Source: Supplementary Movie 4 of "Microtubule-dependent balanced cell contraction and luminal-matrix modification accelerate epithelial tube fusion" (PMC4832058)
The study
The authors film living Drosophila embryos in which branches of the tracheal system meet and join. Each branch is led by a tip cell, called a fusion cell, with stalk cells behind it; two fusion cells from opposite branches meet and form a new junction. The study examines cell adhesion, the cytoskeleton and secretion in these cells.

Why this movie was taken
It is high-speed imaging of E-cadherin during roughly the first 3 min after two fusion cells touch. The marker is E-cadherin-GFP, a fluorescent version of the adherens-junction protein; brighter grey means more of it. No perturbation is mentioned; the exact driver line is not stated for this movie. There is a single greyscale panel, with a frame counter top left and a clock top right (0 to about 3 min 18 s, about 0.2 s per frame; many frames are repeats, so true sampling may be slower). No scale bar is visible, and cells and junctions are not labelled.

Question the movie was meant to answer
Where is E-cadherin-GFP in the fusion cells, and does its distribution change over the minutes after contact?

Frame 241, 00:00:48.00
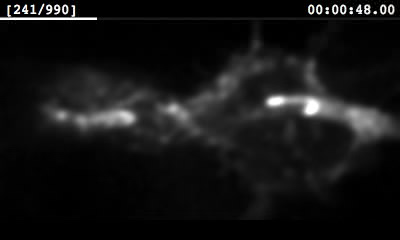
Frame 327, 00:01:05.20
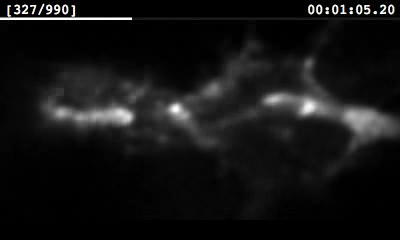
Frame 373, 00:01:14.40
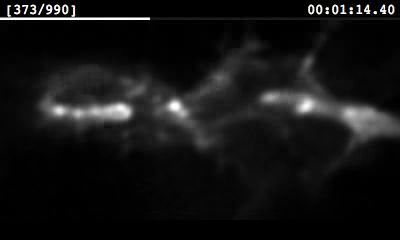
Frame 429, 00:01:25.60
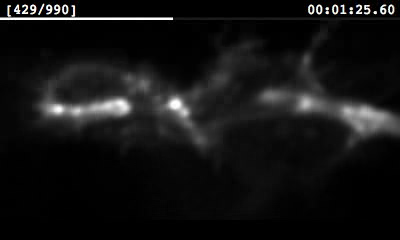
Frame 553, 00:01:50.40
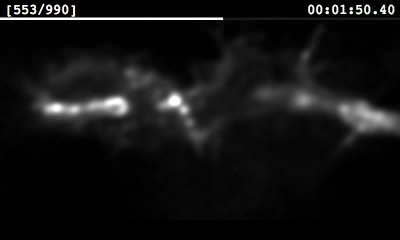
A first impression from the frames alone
The two sides move unequally: the larger cell's rear junction advances while the partner's bar first backs away. Seen: the larger cell's knob ends about a fifth nearer the contact. On my eye estimate from the close-ups, the gap from the partner's bar front to the contact spot widens by roughly a quarter to a third between about 0:45 and 1:36, then closes only slightly. This goes beyond the notes, which said only that the partner's bar did not close in. Known: in fusion cells generally, both rear junctions later converge on the contact. Inference: in the first minutes the larger cell may contract first and the partner may yield or be stretched through the new adhesion, with contraction becoming balanced only later. Alternative: the partner's bar front was blurred early, so its apparent end may have shifted as it came into focus.

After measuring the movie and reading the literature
New cell contact slides toward the larger cell
In one filmed pair of fly airway tip cells, the brightening contact spot shifts about a micrometre toward the larger cell while the pair's total length stays the same, which fits the uneven tugging the paper already counts in normal pairs but could also come from the focal plane moving through a slanted contact.

What could not be tested comes first. This movie is a single optical plane of one pair of cells, so no depth test, myosin reading or force measurement can be made. Whether one cell pulls and the other stretches is untested.

When two tracheal fusion cells meet, each has an older junction with its stalk cell (L and R), and a new E-cadherin contact (C) forms between them. The reader proposed that the larger, right-hand cell shortens first while the partner's junction is pulled back.

For the bright contact spot, in 1 of 1 pair, the numbers hold. The spot-to-bar gap rises from 35.7 px at 30-42 s to 46.5 px at 90-110 s, then eases to 43.5. The spot-to-knob distance falls from 142 to 111 px. Blur, edge choice and intensity steps do not explain it.

Over the first 110 s the distance between the two old junctions stays at 176 px, about 15.1 um. The pair does not shorten then; the contact changes position along it. Shortening to 13.2 um follows, mostly on the larger cell's side.

Several measurements count against a simple reading. The paper's own arrow at time zero marks a second punctum. From that punctum the widening is 13%, and from it to the final merged spot the gap shrinks. The centroid of the contact region shows no widening. The left junction brightens and the right dims meanwhile, so a section sliding through a slanted contact could mimic the shift. Its rate follows brightness only weakly (0.25 and -0.31), which weakens that rival without removing it.

Other pairs give mixed support. Movie 6's control briefly lengthens its shorter side and shortens its longer side, then reverses, with opposite steps in 8 of 9 intervals. Movie 13's control has only 1 of 10. Jitter in C alone produces opposite steps, so such counts do not prove pulling. Neither pair shows a lasting larger-cell-first phase.

My best reading, at about 45%, is a brief unequal movement of the kind the paper calls tug-of-war: it counts this in 72 of 154 control intervals, near the random expectation, and plots it in Figs 3c and 5. The nearest paper I opened is that source paper; PMC4457789, also opened, gives the general principle that unmatched cells move their contact. What is left as new is one sub-minute view of such an event at constant pair length. A rule that the larger cell leads is not established; z-stacks of many unequal pairs would test it.

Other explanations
1) Optical section moving through a slanted contact; about 30%. FOR: the left brightens as the right dims; the contact is a tall band in Movie 13 x-z views and L, C and R lie at different depths in Supplementary Fig. 2; constant L-R fits equally well. AGAINST: weak correlation of the C-L change with brightness change (0.25 and -0.31), no jump at intensity steps. Not excluded: needs a z-stack.
2) Change in what counts as the contact, the two puncta at x 172 and 188 approaching and fusing; about 20% as the whole cause. FOR: checks, the paper's arrow, and the net decrease from vertex to merged spot. AGAINST: the vertex-L distance also rises, by 6.7 px by 90-110 s.
3) Bar front blurred early (the reader's alternative); about 3%. Blurring a late frame up to sigma 8 px moves the front 0.6 px against 9-10 px observed, and the rear half moves too. A tilted bar is not covered by this test and belongs to rival 1.
4) Drift: cannot change relative distances, but means 'the bar backs away' cannot be separated from 'the contact moves right'; about 2% as the cause.

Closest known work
PMC4832058 (source, opened): nearest. Same L, C, R distances, same opposite-sign steps in control pairs, and a laser case of the same form over about 20 min. Differs: coarser sampling and emphasis on balance. Left as new: only a sub-minute view of one such event with constant L-R in one pair. PMC4457789 (opened): states that contact lines should move unless partner cells mechanically match, and finds asymmetric E-cadherin turnover at unbalanced junctions; different cells, no new contact or L/C/R tracking. PMC6756789 (search abstract only): myosin IIA tugging force in junction assembly; not tracheal. The other searches found no paper on a larger-cell-first phase, which is a limited search.

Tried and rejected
Blur as cause (at most 0.6 px). Edge threshold choice (30, 50, 70% and maximum-gradient edges agree). Front-only shift (rear half moves). Intensity steps every 24 file frames, probably compression keyframes: they carry 0.5 px of the rise. x-only distance as an artefact (2D distances agree). The right-tip edge fails from about 117 s as the tip dims, so the knob was used. First Movie 13 line extraction failed; control frames 16-22 gave impossible values and were not used. Movie 13's clock (7 min) disagrees with Fig. 5a (30 min), so no rates were taken from it. Not possible with these files: z tracking, myosin in this pair, laser recoil.

